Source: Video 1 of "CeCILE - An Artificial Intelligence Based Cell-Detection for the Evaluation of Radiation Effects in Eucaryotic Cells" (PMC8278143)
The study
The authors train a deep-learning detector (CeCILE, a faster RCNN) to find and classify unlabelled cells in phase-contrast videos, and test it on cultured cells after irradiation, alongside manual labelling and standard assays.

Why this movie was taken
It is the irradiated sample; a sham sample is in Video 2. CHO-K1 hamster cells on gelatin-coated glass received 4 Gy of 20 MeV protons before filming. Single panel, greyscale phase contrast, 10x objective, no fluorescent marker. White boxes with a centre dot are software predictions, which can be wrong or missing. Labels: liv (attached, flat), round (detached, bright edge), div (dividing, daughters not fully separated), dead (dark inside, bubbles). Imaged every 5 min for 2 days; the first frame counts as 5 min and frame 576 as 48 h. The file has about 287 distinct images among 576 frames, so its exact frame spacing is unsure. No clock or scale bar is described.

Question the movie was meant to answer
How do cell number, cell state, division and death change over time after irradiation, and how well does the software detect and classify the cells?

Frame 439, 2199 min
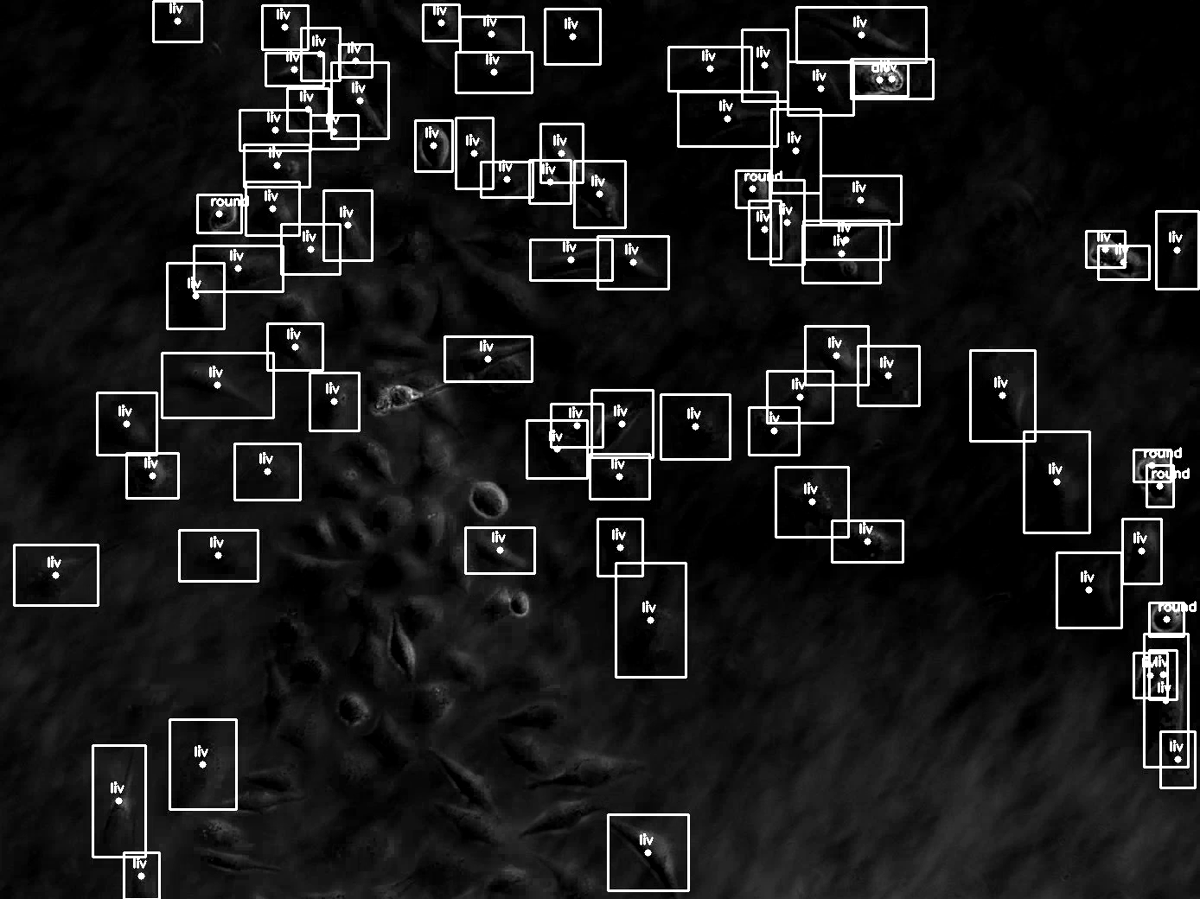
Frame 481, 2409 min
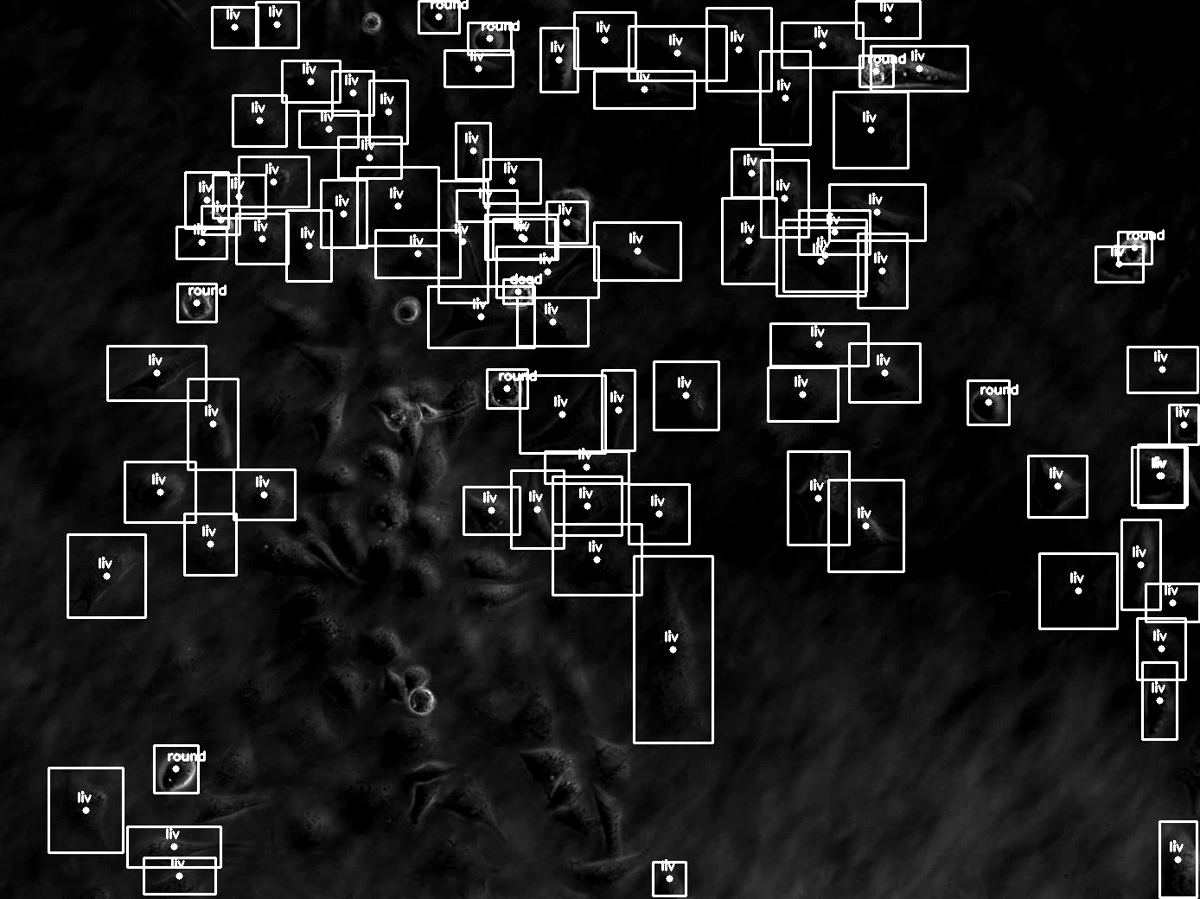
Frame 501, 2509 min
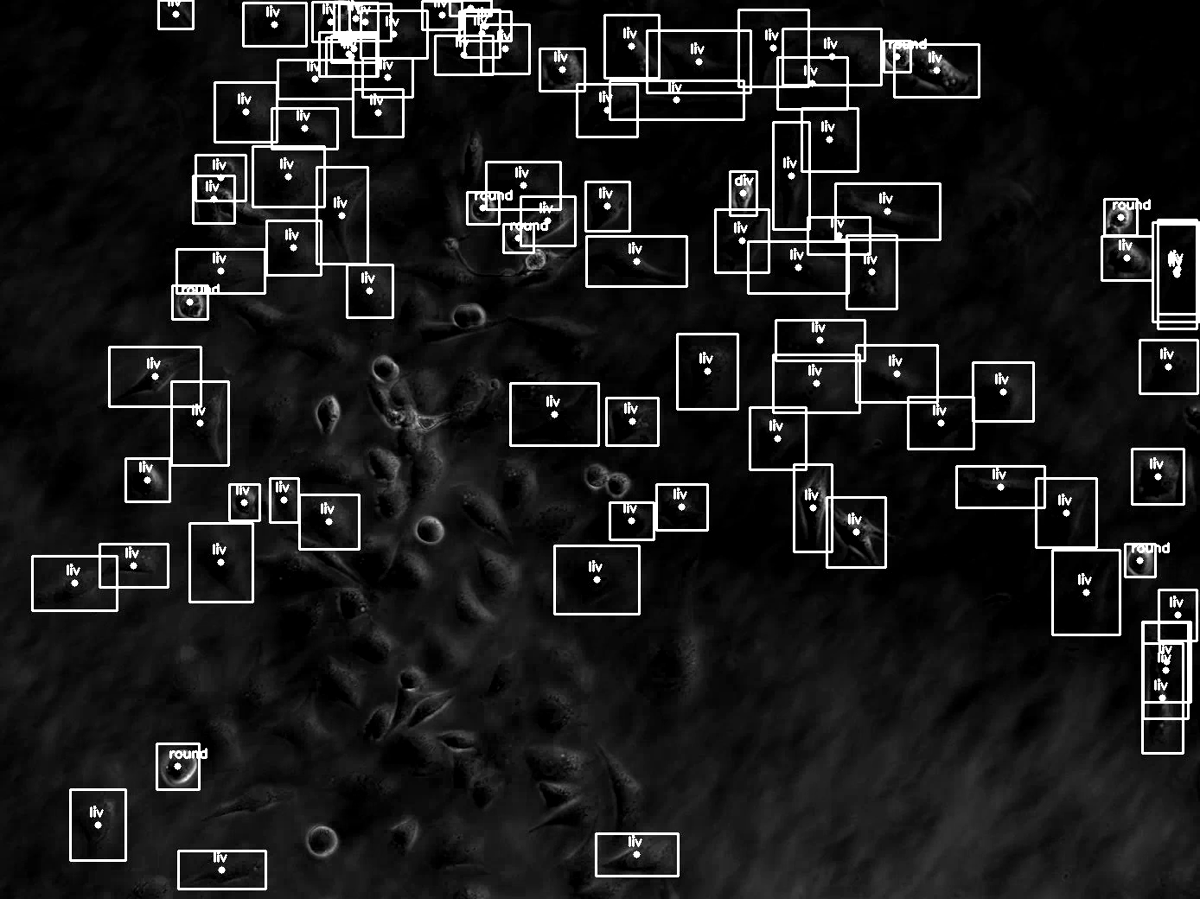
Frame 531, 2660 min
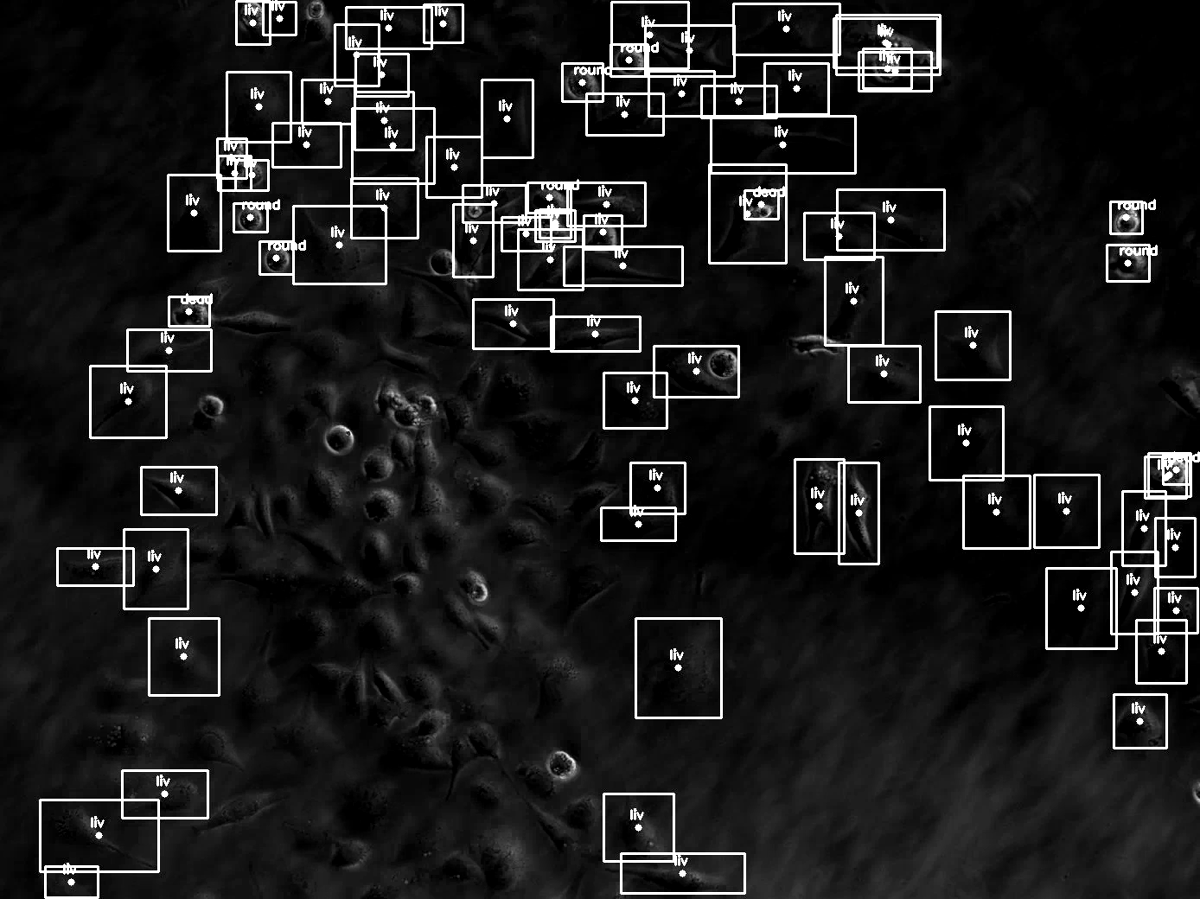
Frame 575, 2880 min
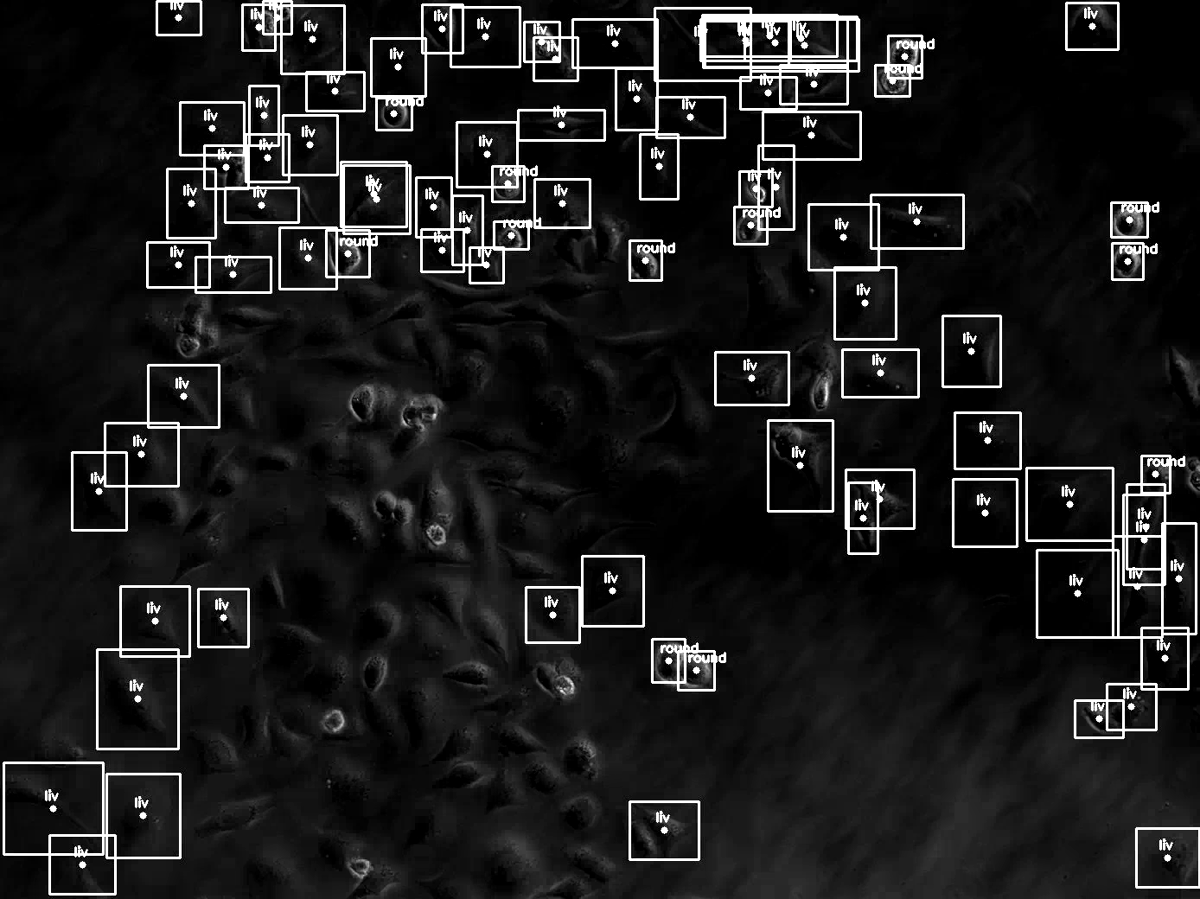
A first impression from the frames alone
The central knot repeatedly switches between a compact knot and three or more round lobes, then resolves into two bodies. Seen: the body is compact at 2219 min, a cluster of round lobes at 2304, knotted at 2384-2409, a clover-like trio at 2464, knotted at 2509-2549, lobed again at 2630, a chain by 2795 and two bright bodies at 2880. Established: apoptotic remnants usually shrink or fragment and do not regain large smooth lobes, and the gaps between lobed views are far shorter than a CHO cell cycle. Inference: something living is involved. It could be a multinucleate cell making repeated failed or multipolar cleavage attempts, a chronically blebbing cell, or several neighbours rounding in turn against a dead core. The sampled lobed views are roughly evenly spaced, but sampling is too coarse to claim a rhythm.

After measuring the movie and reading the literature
A crowd of cells mistaken for one knot
A bright knot that seemed to open into round lobes and close again is really a crowd of several hamster cells around what looks like a dead remnant, and some, but not all, of the lobes are cells rounding up to divide in two.

First, what is missing. There is no nuclear, membrane or death marker, and about four of eight smooth lobes could not be traced to a division. So I do not claim that every lobe is a dividing neighbour.

What holds is narrower. In widely spaced stills a bright knot seems to open into lobes and close again. At full rate it is a small crowd: a granular remnant, labelled dead by the software at frame 371, a wedge-shaped body drawn into a filament, and several cells over, under and beside them.

Five cells in or beside the crowd round up between frames 443 and 525. Four of five clearly become two; the fifth is probable; none becomes three. The lower lobe of the frame-461 trio pinches in two at 464. A cell still flat at 485 is round at 486 and split at 490, giving two lobes of the clover. A cell above rounds at 498 and its two daughters flatten by 509. Two more round beside the clump near 512; the granular one is two cells at 516, the other probably splits. The gaps are irregular.

Measurement supports this only in part. Mothers and one fitted daughter in two events resemble an isolated division, with radius ratios a little below equal halving. Fits failed or were spoiled in the other three. The first mother had been compact for up to 18 frames, longer than any control track, which remains unexplained. Roughly four lobes, including the small right lobe of the clover, stay round without an observed division; they may be crowded, loosely attached or unhealthy.

The sham movie has similar clumps: at one of two remnants a touching cell splits in two and small lobes also persist; at the other no division was seen. Radiation is therefore not needed for this appearance.

The first reader's third option, neighbours rounding in turn against a dead core, is thus partly right; its single-cell options are not supported, though overlap at 466-484 leaves sister fusion possible. The chain and two groups after 526 are unresolved.

The source paper defines these states and counts them, and its 100-detection limit explains the unboxed centre. It does not discuss this clump. The nearest paper, PMC10742313, already reports radiation-induced fusion and three-way division, so even the unusual reading would be of a known kind. The lesson is practical: sparse stills can make a crowd look like one pulsating cell.

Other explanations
1. One multinucleate cell with repeated failed or multipolar cleavage (about 4%). Against: separate mothers for M2-M4 and no three-way split in 5 events. For: no nuclear label; fusion is common after radiation in PMC10742313. 
2. M1 daughters fuse and divide again as M2 (about 5%). For: M2 is full-sized 26 frames (130 min) later, near where one M1 daughter went. Against: a dark cell under the remnant is there at 462-464 before M1 splits, and four bodies can be counted at 486-489; both rest on overlapping outlines. 
3. Chronic blebbing or dying cells as a contributor to untraced lobes (about 25%; as sole cause about 3%). For: about 4 of 8 lobes untraced, persistent small rounds, and irregular bodies after 526. Against: M1-M3 and M5 split cleanly; M3 and M5 daughters respread. 
4. Focus, drift or repeated frames (under 1%). 
5. Engulfment of the remnant or cell-in-cell: not testable here.

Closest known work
PMC10742313 (CeCILE 2.0, opened), nearest: same group and method; cycle 11.4-11.8 h, round about 30 min, division about 10 min; after 3 Gy X-rays 35% of cells show fusion or three-daughter division, against 4% in sham. Same: phase contrast every 5 min after irradiation. Differs: 4 clear events here are two-way and no fusion was seen. Left as new: nothing beyond one local description. 
PMC11189926 (opened): sorts normal and abnormal mitoses, including fusion. 
PMC5505699 (opened): mitosis-driven entry of one cell into another; not shown here. 
PMC6721694 (abstract only): heat-induced multipolar division; not seen here.

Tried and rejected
A single area or lobe-number trace was dropped because the clump has no single outline. The ring-count trace misses touching lobes and also fires on isolated frames up to 576, so it cannot count lobes. Rhythm rejected: cleavage gaps are 26, 12, 14 and 0 frames. 'Resolves into two bodies' rejected as a division: a chain parts into two multi-part groups. My earlier wording that all lobes are dividing neighbours, and that sizes match in every event, was withdrawn after counting.

